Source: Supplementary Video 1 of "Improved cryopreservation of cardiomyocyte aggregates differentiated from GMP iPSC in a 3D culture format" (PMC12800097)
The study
The authors differentiate a human induced pluripotent stem cell line (R26) into 3D cardiomyocyte aggregates in suspension culture, freeze them in different media, with or without 1 h pre-treatment with Y-27632 (a Rho-kinase inhibitor), and assess structure, viability, marker expression and function after thawing.

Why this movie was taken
It belongs to the functional tests. Which sample it shows is not certain, because the file numbering does not match the paper's list of seven videos. File order and image size suggest a recording from the electrical stimulation series, possibly of fresh, never-frozen aggregates at differentiation day 14. It could instead show aggregates frozen in the 10% human serum albumin medium and cultured for 5 days after thawing, either stimulated at 0.5 or 1 Hz or left unstimulated. For stimulation, electrodes were placed in the buffer around the aggregates (10 mA). The view is a single panel of transmitted-light greyscale, with no fluorescent marker. No clock or scale bar is visible in the frames supplied; the frame interval is not given. The file has 1000 frames.

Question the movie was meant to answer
Does the aggregate show contractile movement under the conditions filmed and, if so, where and with what rhythm?

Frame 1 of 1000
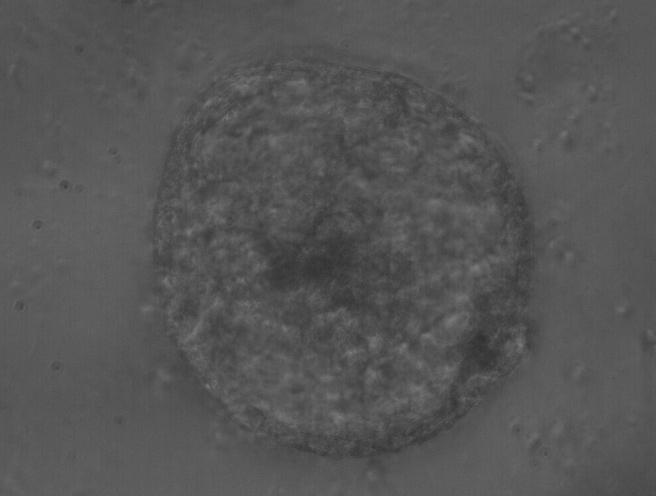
The iPSC-derived cardiomyocytes have packed into one compact, nearly spherical aggregate, with a smooth, continuous outer margin that suggests its surface cells adhere firmly to one another. A thin rim follows much of the edge, perhaps a flattened surface layer, and the darker core probably reflects the thicker tissue that light must cross there, though dense or dying cells could also contribute. A second dark patch lies at the margin beside a small irregularity in the outline. Loose clumps in the buffer may be shed cells or debris. The sharp round specks sit at the same places in companion recordings of other aggregates, so they are dirt in the light path and cannot show whether the dish or fluid moves.

In cardiomyocytes generally, depolarisation opens L-type calcium channels; the calcium entering, plus calcium released from the sarcoplasmic reticulum, lets myosin pull on actin in the sarcomeres, and calcium removal then relaxes the cell. Gap junctions pass the depolarisation between neighbours, so a well-coupled aggregate can twitch as one unit. Immature iPSC-derived cells often fire spontaneously, and field pulses can capture that rhythm if the cells are excitable and coupled.

The recording tests whether this aggregate contracts, where, and how regularly. A single frame cannot separate rest from mid-beat, so this is only a reference shape: the tissue is cohesive, but its contractility, viability and any freezing history remain open.

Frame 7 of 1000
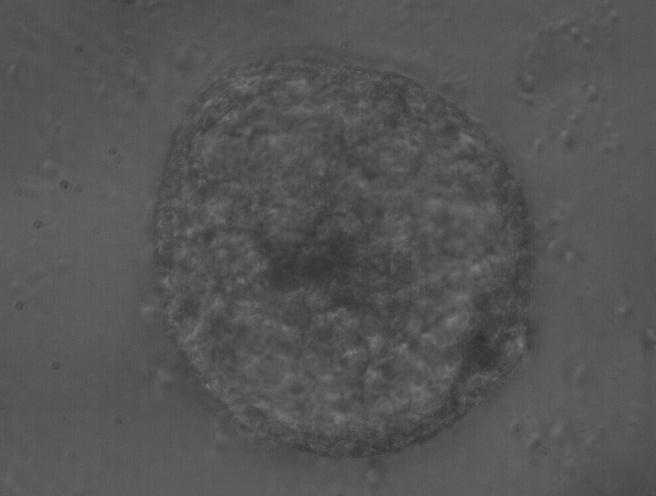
The cardiomyocytes show no visible contraction over these few frames. The aggregate keeps the same outline, the dark core and the marginal dark patch stay put relative to each other, and the texture between them neither shortens nor shears. Particles in the surrounding buffer also hold their places, so no tissue movement large enough to stir the fluid is evident.

A short still stretch fits diastole, when cytosolic calcium is low, troponin-tropomyosin blocks most myosin binding and the sarcomeres are relaxed. It would look the same if the cells were not excitable, or if their shortening were too weak or too deep in the tissue to shift anything visible. With the frame interval unknown and some frames duplicated, this span could be much shorter than the gap between beats, at 0.5 or 1 Hz or at a spontaneous rate. It therefore gives a provisional resting shape for comparison, and does not show that the aggregate has failed to beat.

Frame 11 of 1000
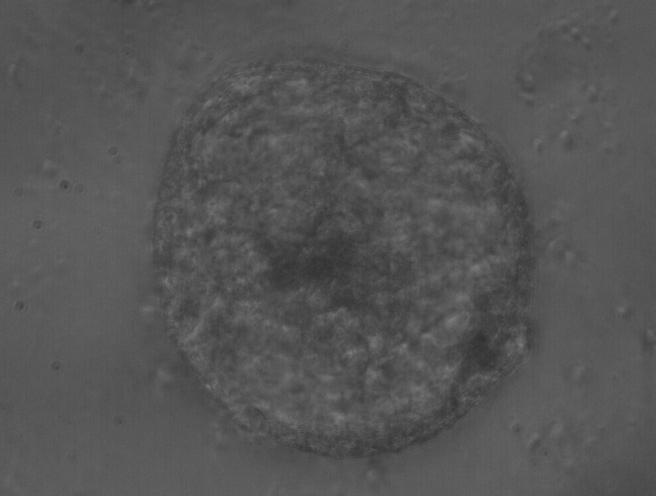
The cardiomyocytes still show no resolvable contraction. The outer margin keeps its curvature, and the dark core, the marginal patch and the tissue texture between them hold their spacing. The faint changes in the central texture have no consistent inward or sideways direction, so they are better read as image noise than as sarcomere shortening.

The continued stillness extends the provisional resting shape and again fits diastole. Because nothing recoils or re-expands, there is also no sign that the aggregate is finishing a beat that began before filming, although a slow, weak relaxation could go unseen. Quiet tissue between beats and tissue that cannot be excited still look the same here, and with no frame interval this stretch says nothing about rhythm or pacing. A first coordinated displacement of the texture or margin would separate the two.

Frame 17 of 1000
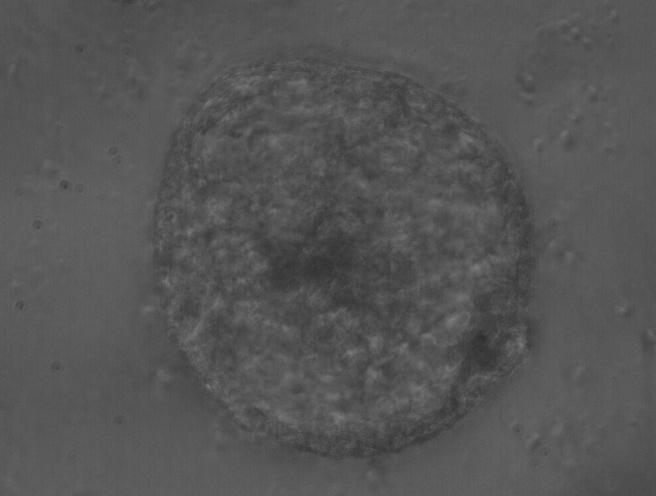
The cardiomyocytes still show no contraction that stands out from the frame-to-frame flicker. The surface layer keeps its curvature, and the dark core and marginal patch hold their spacing. The small differences in texture within the tissue do not build into a shared direction of shortening, and the margin is not drawn inward.

If these cells are excitable, they are most simply still in diastole, with cytosolic calcium probably too low to support much cross-bridge cycling. A weak twitch confined to a few cells could also be absorbed by the surrounding passive tissue, or occur along the line of sight and leave the outline unchanged. The added stillness strengthens the resting reference shape, but it does not yet distinguish a pause between beats from inexcitable tissue.

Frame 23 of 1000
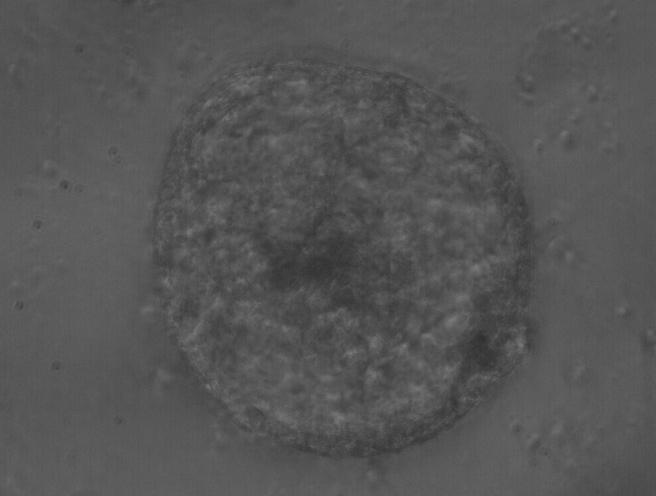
The cardiomyocytes still show no resolvable contraction. Near the marginal dark patch, where a local twitch would be easiest to see against fixed landmarks, the neighbouring bright tissue and the surface layer keep their spacing. The core and the opposite margin hold still too, and the slight texture differences do not develop into shortening followed by recoil.

The aggregate therefore remains at its provisional resting shape, most simply in diastole if its cells are excitable. The lack of gradual drift also gives no sign of a slow, sustained contracture, such as calcium overload or ATP depletion can produce in cardiomyocytes, but a steady contracture already present before filming would look just as still. Without a frame interval or a visible stimulus marker, this stretch cannot show whether a pulse arrived and failed to excite the tissue, or whether none has yet been delivered.

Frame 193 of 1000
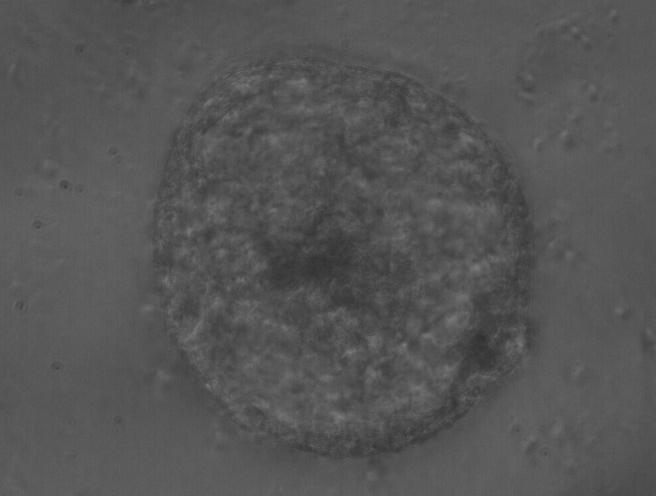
The aggregate trembles around an unchanged resting shape, and its cardiomyocytes show no contraction that stands apart from this. Soon after the last note the whole tissue begins a small to-and-fro oscillation, about every 24 frames, which swells, fades near the middle of the interval and swells again. At its strongest it carries the side away from the marginal patch by only about 0.3% of the aggregate's width to either side of rest.

This is probably passive. The core, margins and patch move in step, less on the patch side, while a loose clump floating nearby swings further than the tissue and other debris, probably settled on the dish, stays still. A loosely held sphere in vibrating fluid would behave like that; a twitch should pull tissue one way and then pause. Beneath the tremor the margin, core and patch return to the same places, so no twitch, sustained contracture, swelling or loosening has occurred. With the frame interval unknown, even this longer stretch could lie within one diastole, so it counts neither for nor against excitability.

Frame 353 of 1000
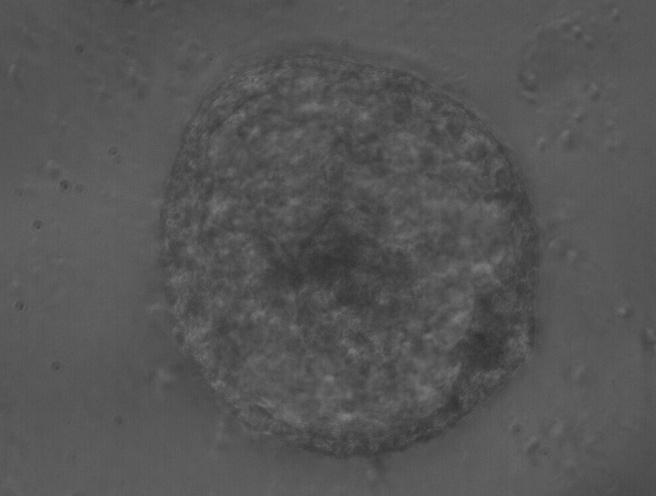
The cardiomyocytes have probably contracted together: the resting phase ended near frame 200, and the aggregate drew toward the side bearing the marginal patch. The movement is half complete by about frames 240 to 255 and close to its full extent now. It is much larger than the tremor and goes one way.

The pull is uneven. The free side, opposite the patch, has moved by about 1.5% of the aggregate's width and the patch by about half as much, so the tissue between them has shortened by nearly 1%; the outline is very slightly taller across that direction. Shortening along one axis with slight bulging across it fits sarcomere shortening in nearly incompressible tissue held more firmly on the patch side. The dark core's shading has shifted further than the cell texture over it, probably because the thickest light path moved as the aggregate changed shape or tilted, and other cells have come into focus.

Some loose debris follows part of the way while other clumps stay still, so stage drift does not explain it. A passive tilt or a push from flowing buffer remains possible, and nothing here shows whether a pulse triggered the movement.

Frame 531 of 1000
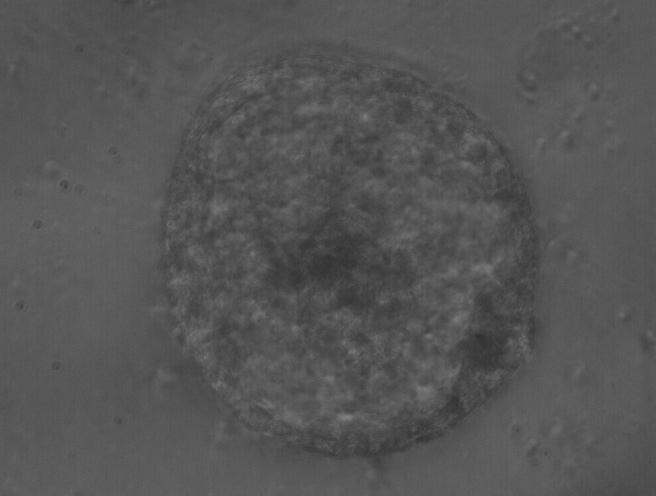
The aggregate holds the shortened state it reached by the previous note. Its free side has crept only about 0.2% of the aggregate's width further toward the patch, the patch has stopped moving, and the outline stays narrowed along the line between them. If this is a contraction, the cells have reached a plateau in which cross-bridge force balances the elastic tissue and whatever holds the patch side; calcium would still be high enough to keep the sarcomeres active. A passive tilt that had come to rest would look similar, and without a frame interval the plateau could be a brief part of one beat or a long hold.

The tremor continues on top of this state and has grown stronger in the latest frames. A fine dark strand bordering the core becomes less distinct there, which the tremor explains by tipping the strand slightly in and out of focus, so it need not be a separate local twitch. The tremor was also present at rest and moves the tissue in step, so these ripples should not be counted as beats.

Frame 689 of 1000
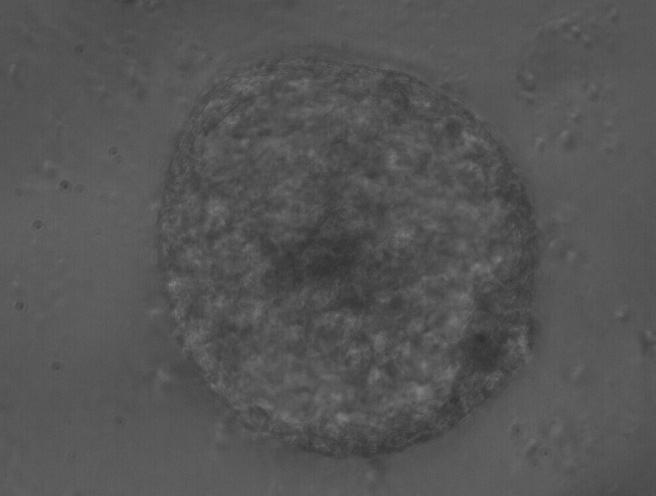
The aggregate is now relaxing. From about frames 540 to 600 its free side started to move back outward, and by this note that side has recovered roughly a third of its displacement. The return is slower than the onset, as expected if cross-bridges detach gradually while calcium is cleared and the stretched elastic tissue recoils.

Recovery is uneven. Tissue around the marginal patch began returning first and has already regained about half of its smaller displacement, whereas the texture over the dark core has hardly moved back, although the core's shading has started to draw away from the patch. The outline is slightly broader along the line from free side to patch and slightly lower across it, the reverse of the earlier change. Different regions could be relaxing at different times, or a tilt could be unwinding unevenly.

A reversal along the same line as the onset weakens a one-way roll and supports one contraction with relaxation under way. The tremor continues in the latest stretch, but no second contraction begins. One incomplete cycle cannot give a beat rate or show capture by pacing.

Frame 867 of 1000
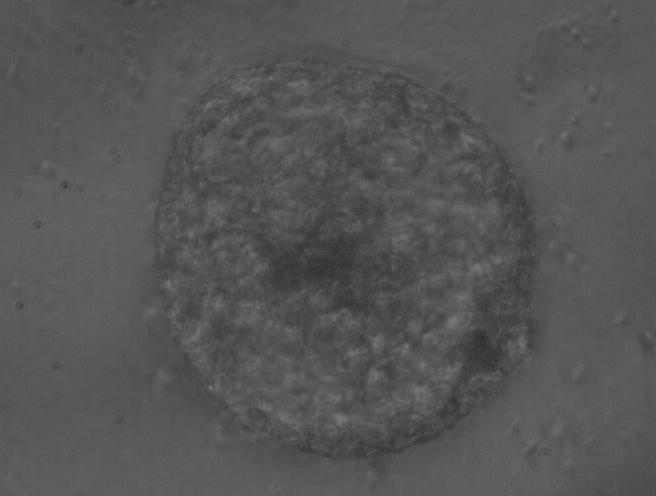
Relaxation continues and is now well advanced. The free side, opposite the marginal patch, has recovered about three quarters of its displacement, passing its halfway point near frame 720, while the core, slower to start, reached halfway only near frame 830. The patch has moved little since the last note because it had already done much of its returning. The outline has widened again along the line from free side to patch.

The texture beside and beyond the core now closely resembles the resting pattern, so the same cells have come back to nearly the same position and focus. That fits elastic recoil as the sarcomeres release better than a sphere rolling to a new face, though rocking there and back could do the same. The long, decelerating tail probably reflects slowly declining calcium together with viscous resistance from tissue and fluid.

The tremor is still present, with a stronger burst around frames 760 to 820, but it is superimposed on the return and does not interrupt it. No second contraction has started, so rhythm and capture by pacing remain undemonstrated.

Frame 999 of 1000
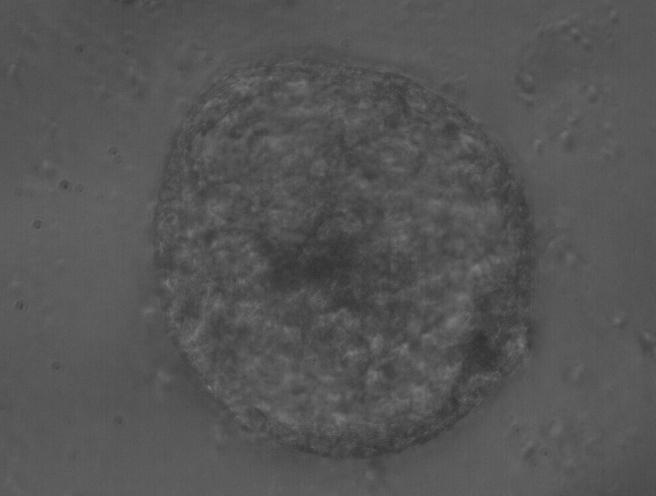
The aggregate ends the recording almost back at its resting shape, with its cardiomyocytes probably near full relaxation. Margin, core and patch lie within about 0.3% of the aggregate's width of where they began, leaving roughly a fifth or less of the displacement unrecovered, and the cell texture matches the first frames closely. The last part of the return is very slow, which could be a passive viscoelastic tail or a small permanent shift of a loosely held sphere. The fine strand beside the core and the tissue near the free margin look a little sharper because they are returning to their original focus, and the tremor has weakened.

Across the recording the aggregate rested, drew together toward the patch side, held, and recovered along nearly the same path. That is most simply one contraction and relaxation involving most of the tissue, strongest in displacement on the free side. The cells stayed cohesive throughout. A second beat does not occur before filming ends, so there is no interval from which to judge rhythm, and nothing visible ties the beat to a pulse.

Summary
In cardiomyocytes generally, depolarisation raises cytosolic calcium, myosin pulls on actin, and calcium removal lets the tissue recoil; gap junctions can spread the signal. Here a cohesive aggregate of iPSC-derived cardiomyocytes kept its resting shape until about frame 200. Its tissue then moved toward the marginal patch, half complete by frames 240 to 255 and near its maximum by about 350. It held there until about frames 540 to 600 and returned more slowly, half-way on the free side near frame 720. By frame 999 roughly four fifths or more of the displacement had recovered and the texture closely matched frame 1.

This reversible excursion is most simply one contraction and relaxation. The tissue shortened by about 1% along the line of movement and bulged very slightly across it. Some debris in the dish stayed still, which argues against stage drift; the fixed round specks are dirt in the light path and prove nothing. A reversible tilt or fluid push remains possible. A faint tremor, about every 24 frames, runs through nearly the whole recording and is probably passive.

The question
The movie answers partly. The aggregate shows one movement that is probably contractile. It involves most of the tissue but unevenly: at the plateau the free side moved by about 1.8% of the aggregate's width, the patch by about 0.8%. Whether only the free side contracted, or the whole aggregate pulled against a more firmly held side, is unclear.

Rhythm is not answered, because one excursion gives no interval and no stimulus marker is visible. Four companion recordings of two other aggregates beat repeatedly, about every 38 or every 19 to 20 frames. That two-to-one ratio fits the listed 0.5 and 1 Hz recordings of cryopreserved aggregates, so this movie is probably the remaining one in the series, fresh aggregates under stimulation, though this is not proven.

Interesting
1. The excursion is long in frames, about 470 at half height. If the companions were paced at 0.5 and 1 Hz, their twitches last about 0.5 to 0.65 s at half height. A similar twitch here would mean high-speed filming and a recording of only a little over one second, enough for one beat. At an ordinary video rate it would instead be a sustained contraction or passive tilt. Confidence is high in the shape, low in the time scale. Recover the frame rate, then image calcium and motion together, with and without a myosin inhibitor such as blebbistatin.

2. The tremor occurs before, during and after the excursion, waxing and waning. Tissue regions move nearly in step, and a floating clump swings further than the tissue, while some other debris stays still. Vibration of the fluid and loosely held aggregate explains this better than weak twitches. Confidence is moderate. Film a non-beating aggregate under myosin inhibition, with the pump, stage and stimulator switched off in turn.

3. The tissue at the dark marginal patch moved less than half as far as the free side and began returning earlier. It could be near an attachment point, or contain stiff, non-muscle or dying tissue. Confidence is high that it moves less, low on its identity. Stain sections for troponin T, collagen and death markers, and repeat with the aggregate freely suspended or reoriented.

